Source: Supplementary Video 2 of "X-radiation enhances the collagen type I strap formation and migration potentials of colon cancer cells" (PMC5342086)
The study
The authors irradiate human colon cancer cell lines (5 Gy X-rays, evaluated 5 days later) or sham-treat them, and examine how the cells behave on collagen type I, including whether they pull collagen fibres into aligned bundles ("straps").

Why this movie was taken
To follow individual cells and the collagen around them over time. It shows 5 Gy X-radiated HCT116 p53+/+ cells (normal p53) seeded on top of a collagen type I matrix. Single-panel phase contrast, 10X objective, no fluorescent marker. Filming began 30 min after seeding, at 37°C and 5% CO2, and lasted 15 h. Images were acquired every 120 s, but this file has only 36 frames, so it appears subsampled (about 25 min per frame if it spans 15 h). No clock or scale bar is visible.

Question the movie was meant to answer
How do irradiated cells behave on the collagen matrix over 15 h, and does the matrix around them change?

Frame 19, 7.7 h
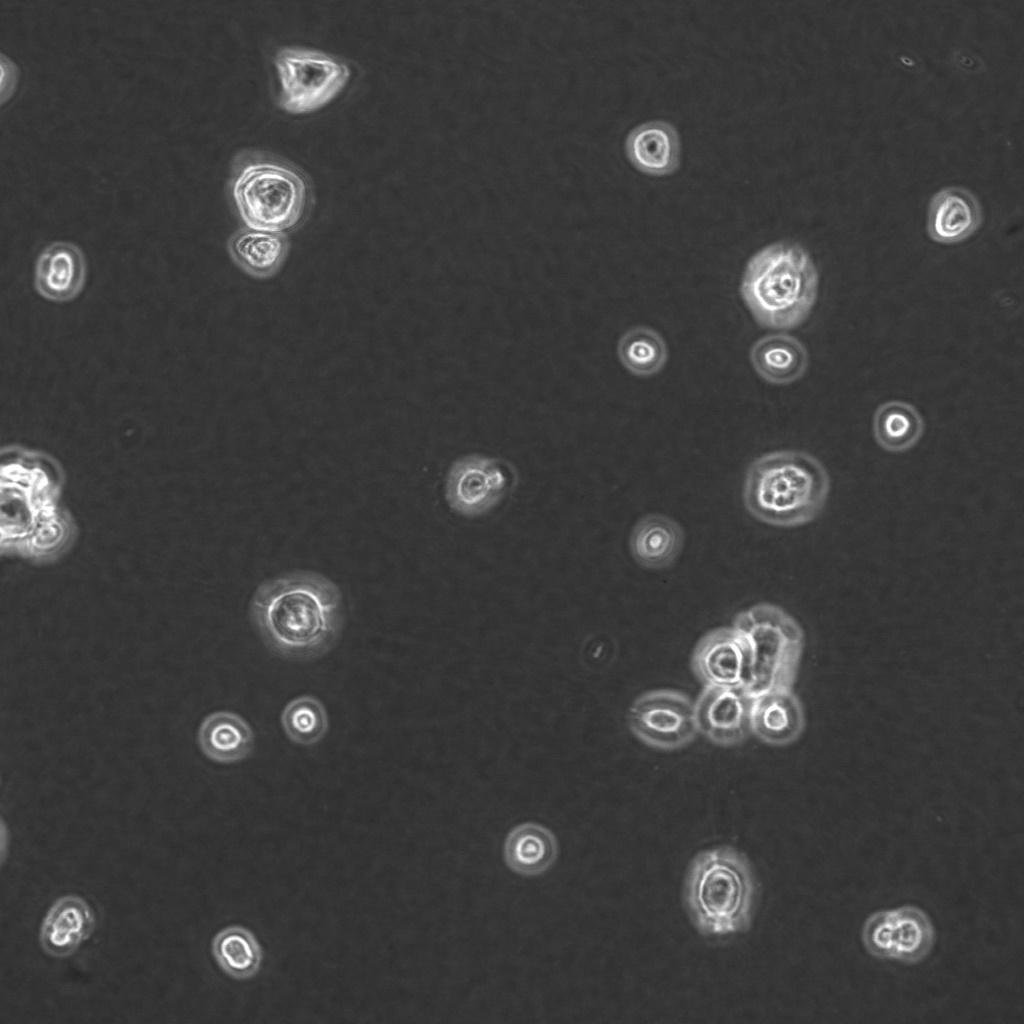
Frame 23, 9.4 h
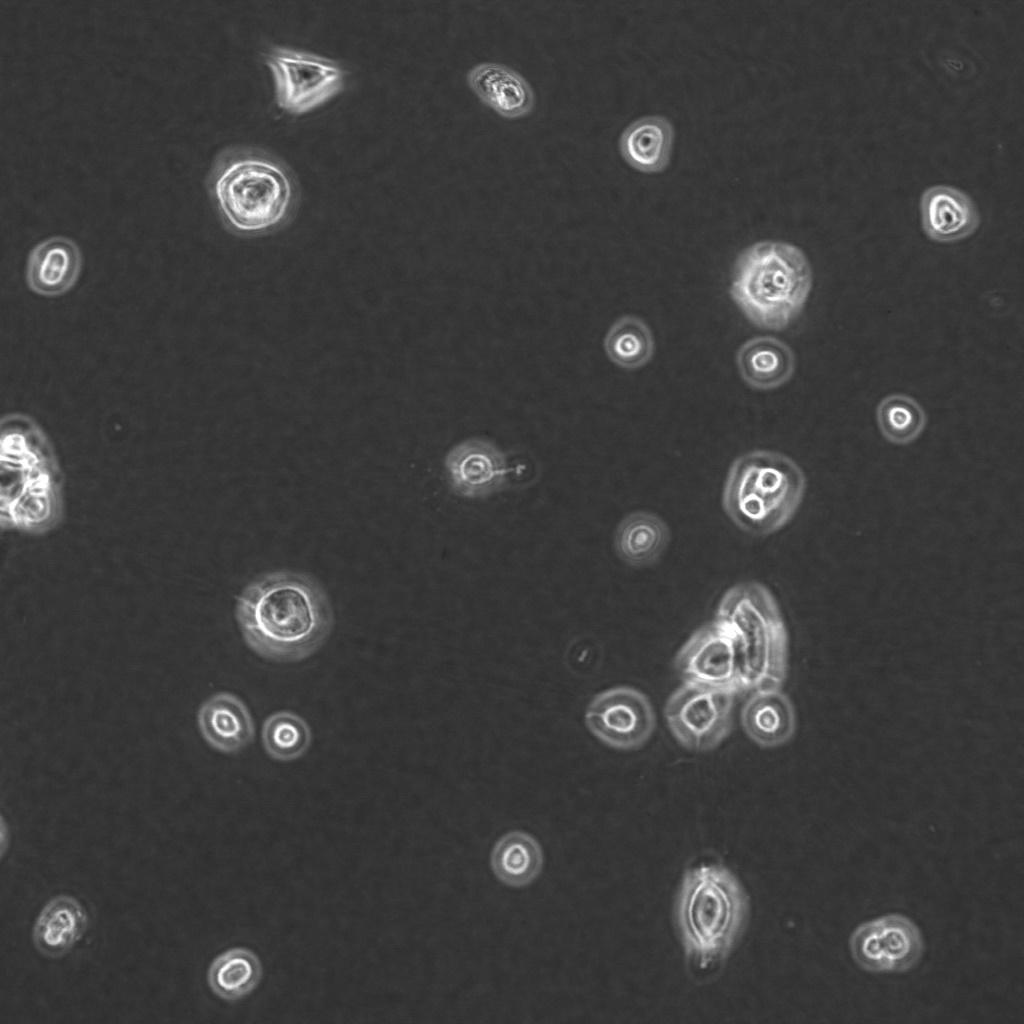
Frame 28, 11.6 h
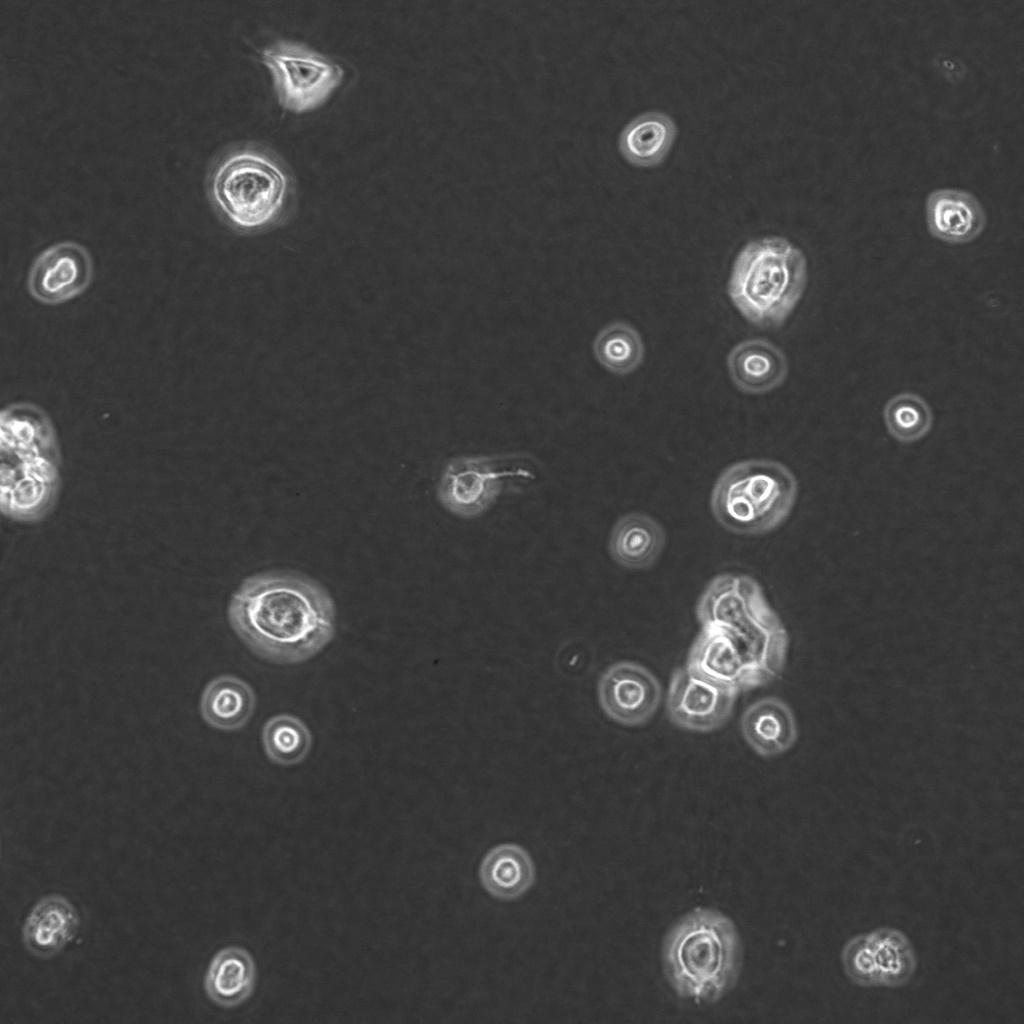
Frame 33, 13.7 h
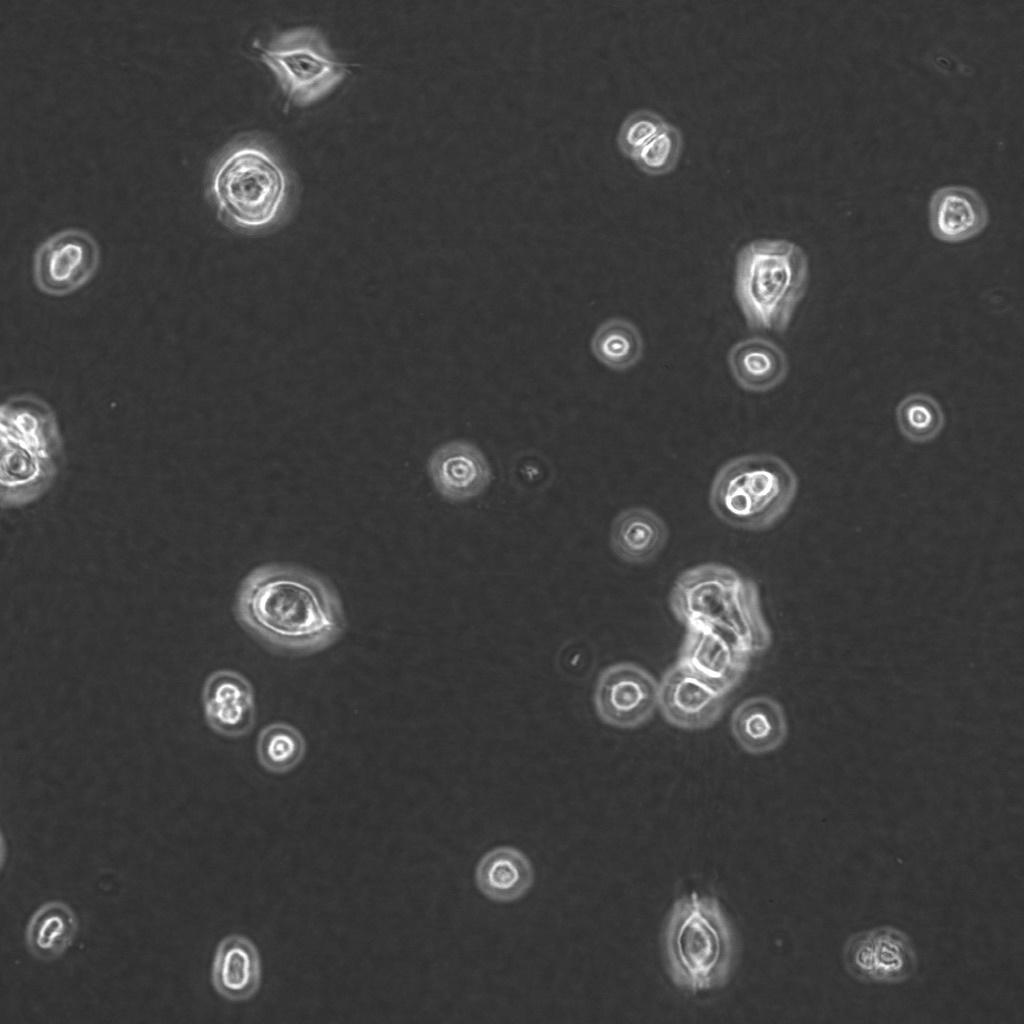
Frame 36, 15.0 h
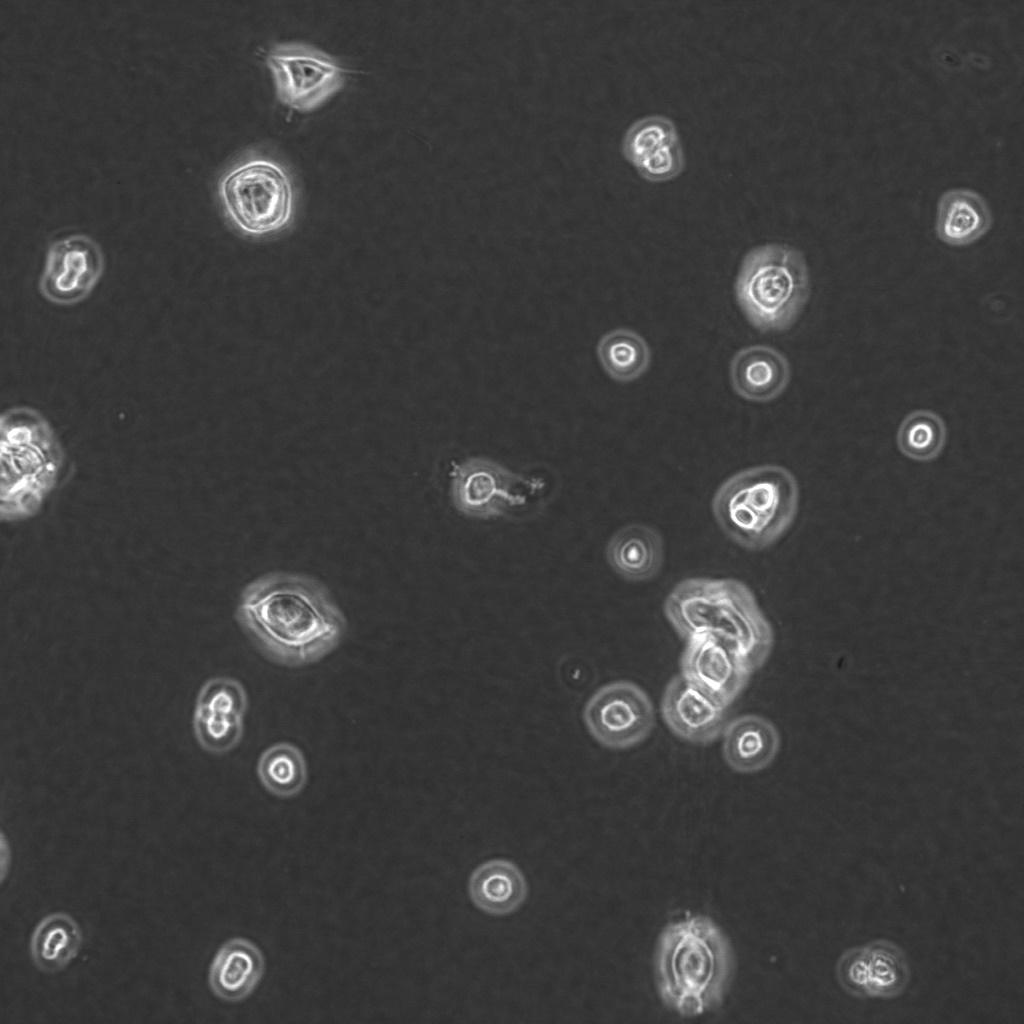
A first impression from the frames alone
Faint parallel lines persist in a widening gap between two pulling partners. Seen: several faint lines appear between the spindle tip and the cluster by 6.9 h, follow the spindle axis, become better aligned and stay to 15.0 h while the gap widens. The collagen on either side looks disordered. Known: sustained actomyosin traction can align collagen I between epithelial cells. Inference: this is an incipient strap that keeps its alignment when the spindle briefly rounds, which would mean the matrix stores the tension history. Retraction fibres left by the receding cell are the main rival.

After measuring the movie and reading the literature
Aligned collagen strap lasts as cells separate
After one large irradiated colon cancer cell and a cell cluster nearly touched and then moved apart, faint aligned lines remained in the matrix between them, and the paper's own supplementary figure already marks these lines as a collagen strap.

Two tests that would settle the first reader's idea cannot be run on this file: imaging collagen and membrane separately, and releasing tension. What follows concerns one gap in one movie.

Contractile cells on collagen can draw the fibres between them into a strap. The first reader saw faint parallel lines between a spindle-shaped cell and a cluster and proposed a strap that stores its tension history.

The lines are real. In frames 17-36 the gap texture is biased along the spindle-cluster axis (index 0.15-0.27), while cell-free windows average about -0.05 and seldom match it; flanking strips lack the bias. Among all cell pairs tested, this gap ranked first in 4 of 5 frames and missed in frame 25. Most pairs show nothing. Alignment does not increase steadily, so 'better aligned' fails.

The gap first shrank from 217 px to 26-31 px, then widened to 154 px. The lines thus became clear after near-contact and remained while the partners separated.

Texture near the gap moved toward the spindle more than texture to the side: 21-27 px against 0-15 px, later 37-51 px against 18-26 px. This suggests that matrix is being moved, beyond what retraction fibres alone would give. Against a simple stretched strap, texture near the cluster later moved more than texture nearer the spindle, and tracking along parallel lines is weakly constrained. Some retraction fibres may be mixed in.

The paper already marks this strap. Supplementary Fig. S3B, the final image of this movie, has its only arrow on these lines. Figs 1 and S5 show by SHG that straps in this assay contain collagen, in SW480 cells, and Fig. 4 shows that strap formation needs integrin beta1. The text says straps come and go and promote approach; this pair is one exception, and its time course is not described.

No other movie shows a persistent aligned gap: 0 of 14 pair-frames in the sham movie, 1 of 4 in Video 3 and 1 of 11 in Video 4, with gaps under 45 px untested. Video 4 has a related fan of lines that later weakens.

Memory is not shown. Rounding at frame 28 was slight, alignment was 0.162 there, and tension was never known to be released. Irreversible collagen bundles between cell pairs were already demonstrated in PMC5635002.

Verdict: very probably a collagen strap that the authors already arrowed. Only the separation of this one pair is an added detail.

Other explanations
(a) Retraction fibres or membrane residue as the main source, about 10%. For: edges came within 26-31 px and then receded; a bright dot stays on the line. Against: several parallel lines across about 50 px, a wide co-displaced texture zone, and fibres in the sharper final image. A minor admixture cannot be excluded.
(b) Halo, codec or interlace pattern, about 2%. Against: control windows lean to the opposite sign and most pairs in the same frames show nothing. Early frames have a banding pattern near the top, away from this gap.
(c) Stored tension history in addition to a strap: untested here; about 10-15%, on general knowledge of collagen plasticity.
(d) Widening by drift alone: rejected. From frame 17 to 36 the cluster-side edge moved -11 px and the spindle-side edge +78 px.

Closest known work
PMC5342086 (source; opened): same strap, same movie, arrowed; gives no time course or separation. 
PMC5635002 (opened), nearest other work: aligned, dense collagen bundles between MDA-MB-231 cell pairs, partly irreversible after cytochalasin-D, with the permanent fraction rising toward one with maturation time. Tests the memory idea directly; differs in cell type, 3D embedding and confocal reflection. 
PMC8115695 (passages opened): plastic collagen alignment around mammary organoids that 'captured its history'; multicellular, 3D. 
PMC11244807 (abstract only): model of aligned dense bands joining cells. 
Left as new: only the time course of one pair, a strap present while its partners separate.

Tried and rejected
Full-frame drift by masked correlation and the first all-pairs test returned no output; the first was replaced by object tracking, affine fits and local texture tracking, the second by a faster version. The affine fit for frames 17-36 was poor (median residual 22.6 px) and was not used for strain. Column-profile persistence did not favour the gap: 0.82 against 0.86-0.93 in controls, because ordinary texture also persists. Progressive alignment was rejected. The strip below the spindle showed no comparable alignment (-0.26 to +0.09, frames 17-24). Isolated single-frame hits in other pairs are near the chance rate and are not claimed.

